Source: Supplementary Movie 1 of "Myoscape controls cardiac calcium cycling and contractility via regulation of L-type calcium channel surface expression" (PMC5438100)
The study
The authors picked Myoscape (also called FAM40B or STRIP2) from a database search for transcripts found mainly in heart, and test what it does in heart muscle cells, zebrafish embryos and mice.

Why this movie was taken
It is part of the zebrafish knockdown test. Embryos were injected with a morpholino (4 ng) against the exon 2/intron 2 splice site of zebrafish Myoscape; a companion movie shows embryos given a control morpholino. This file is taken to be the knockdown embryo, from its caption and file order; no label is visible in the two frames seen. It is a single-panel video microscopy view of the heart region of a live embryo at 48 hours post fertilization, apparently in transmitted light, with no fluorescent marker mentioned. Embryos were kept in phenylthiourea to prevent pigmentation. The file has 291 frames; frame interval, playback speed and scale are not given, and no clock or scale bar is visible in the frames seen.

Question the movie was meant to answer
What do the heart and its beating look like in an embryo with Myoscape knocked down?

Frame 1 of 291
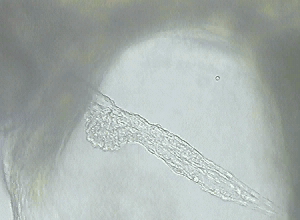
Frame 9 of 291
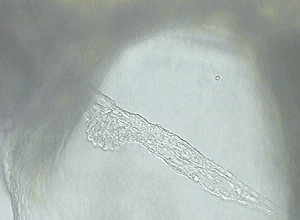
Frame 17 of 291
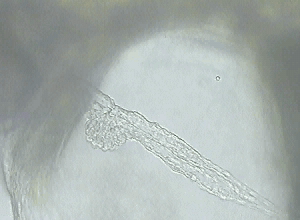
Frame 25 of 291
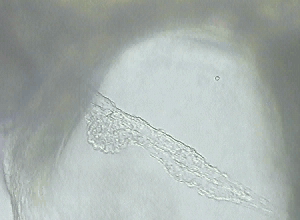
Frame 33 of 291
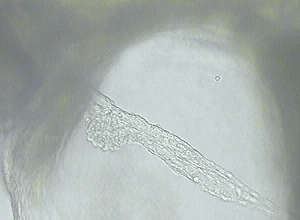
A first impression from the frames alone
Each beat runs in the apparently reversed order, rounded end first and yolk-side tube last. Seen: the rounded end shortens, the tube fills beside the junction, and the fullness then travels to the yolk-side end, which shortens late. The contact sheets and kymograph show a matching wall motion in all nine beats. Known: excitation normally starts at the venous pole and crosses from atrium to ventricle. Inference: the pacemaker may have moved to the ventricular or junctional end, or fluid is being pushed back through a junction that holds back little. If the chamber identities are swapped, with the tube as ventricle, the order would be ordinary forward conduction, so identity must be settled first.

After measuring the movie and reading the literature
Knockdown fish heart beats from the wrong end
In the one filmed zebrafish embryo with reduced Myoscape, every measurable heartbeat shortens first at what is probably the ventricle and its neck and last at the yolk-side inlet, the opposite of the healthy order.

A healthy embryonic heart beats from its inlet at the yolk, through the atrium, into the ventricle. The first reader suspected that this knockdown heart runs the other way. Its motion does, in one embryo. Electrical origin, chamber markers in this animal and a second knockdown embryo are all missing, so the cause is untested.

With duplicate frames removed the movie holds nine similar beats, 27-28 unique frames apart, about 55 per minute if 25 frames per second is real time. The control, on the same basis, beats at about 147.

I followed wall texture from rest into each beat. In 9 of 9 beats the rounded-end and neck side shortens first, by about 14%, while the yolk side is stretched by about 5%. The ball-side wall and neck start within about a frame; the neck shortens most, and the outer ball mainly swings. A bulge then travels from the neck to the yolk end in about five unique frames; automatic fits were clean in 3 of 8 beats. Tracked backward from rest, the yolk side shortens last, by 6.5-9.8% in 8 of 8 followed beats, while the rounded-end side is stretched beyond rest. That mirror image is the strongest evidence, because a tube merely receiving fluid would not readily pull the relaxed neck toward the yolk.

Some measurements go the other way. The yolk side narrows early by up to 2.4 px even on the same material, more than simple stretch predicts, so a weak early squeeze is possible. At offset 7 the extreme yolk end disagrees in at least one beat. The test for backward playback favours true order at the neck and mid-tube but is neutral at the yolk end. The yolk side widens as it shortens, as passive filling would allow.

Chamber identity is inferred. The supplementary figure places the atrium on the yolk side in control and morphant, and stills share the head-left layout; Movie 1 carries no label. The control shows blood moving yolk to head, coarsely.

Best reading: an escape rhythm from the ventricular or AV-canal side, about 60%. Backward flow, normal at this age, is the main rival.

The paper reports weak ventricles, oedema and congestion; in the text searched, Fig. 3 and Supplementary Fig. 6 I found no fish rate or sequence. The nearest paper opened shows the AV canal as a secondary pacemaker in isl1 morphants, still generally forward. What is new is the reversed order in one Myoscape morphant. Voltage mapping in several morphants with contraction blocked would settle it.

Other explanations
A. Passive reflux, about 19%: ventricle pushes fluid back through an incompetent canal into a passive atrium. For: bulge travels from the neck; the yolk side widens 1-3.5 px as it shortens at offset 7, and ballooning alone can shorten a wall. Against: the already relaxed rounded-end side is pulled 4.8-7.4% beyond rest (8/8). Both may coexist.
B. Chamber identities swapped, ordinary forward conduction, about 8%. Against: Supplementary Fig. 6 and Fig. 3g. For: no label in the movie.
C. Movie played backwards, about 6%. Against: abrupt start and slow finish at the neck (7.5 versus 2.6 px over three frames) and mid-tube (6.7 versus 3.5). Not against: s 130-150 nearly even (5.9 versus 4.7), and the yolk end slightly the other way (5.0 versus 5.8).
D. Forward atrial beat followed by a very long AV delay, or a weak early atrial squeeze at the same time as the neck, about 5%. Against: the wave in the tube runs neck to yolk. For: early yolk-side narrowing up to 2.4 px.
E. Drift, splice or duplicates, about 2%: duplicates removed, particle steady.

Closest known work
Nearest, opened in passages: PMC8558220. Same: the zebrafish AV canal as secondary pacemaker, with ectopic activity in isl1 morphants at 48 hpf. Differs: excitation there still generally runs sinoatrial to AV, and it is optical mapping of another gene. Left as new: a regular neck-to-yolk contraction order in one Myoscape morphant.
PMC3473062 (opened in passages): isl1 mutants, slow irregular beating, but every atrial beat is followed by a ventricular one.
PMC10185342 (opened in passages): nr2f1a mutants, slow atrial conduction; no ventricle-first beating in the passages read.
PMC2773122 (opened in passages): backward flow in the AV canal is normal before valves form (about a third of the cycle); supports rival A, concerns flow.
PMC5962599 (opened in passages): not about conduction order.
PMC4335124, PMC7785991, PMC4123067: abstract openings only.
Optogenetic reversal of zebrafish heart conduction is recalled from memory, not found.

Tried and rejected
Fixed-position widths suggested that the yolk side narrows first; following the same material removed most, not all, of this. Whole-tube optical flow to a fixed reference was too noisy. Summed frame-to-frame tracking did not close to zero over a beat, so I tracked forward from rest for the start and backward from rest for the end. Tracking at offsets 4-6 is poor and not relied on. Colour did not identify yolk. Literature searches gave no reversed-beating match. Corrected on re-check: clean bulge fits are 3 of 8, not 4, and the neck is the strongest but not clearly the first part to shorten.

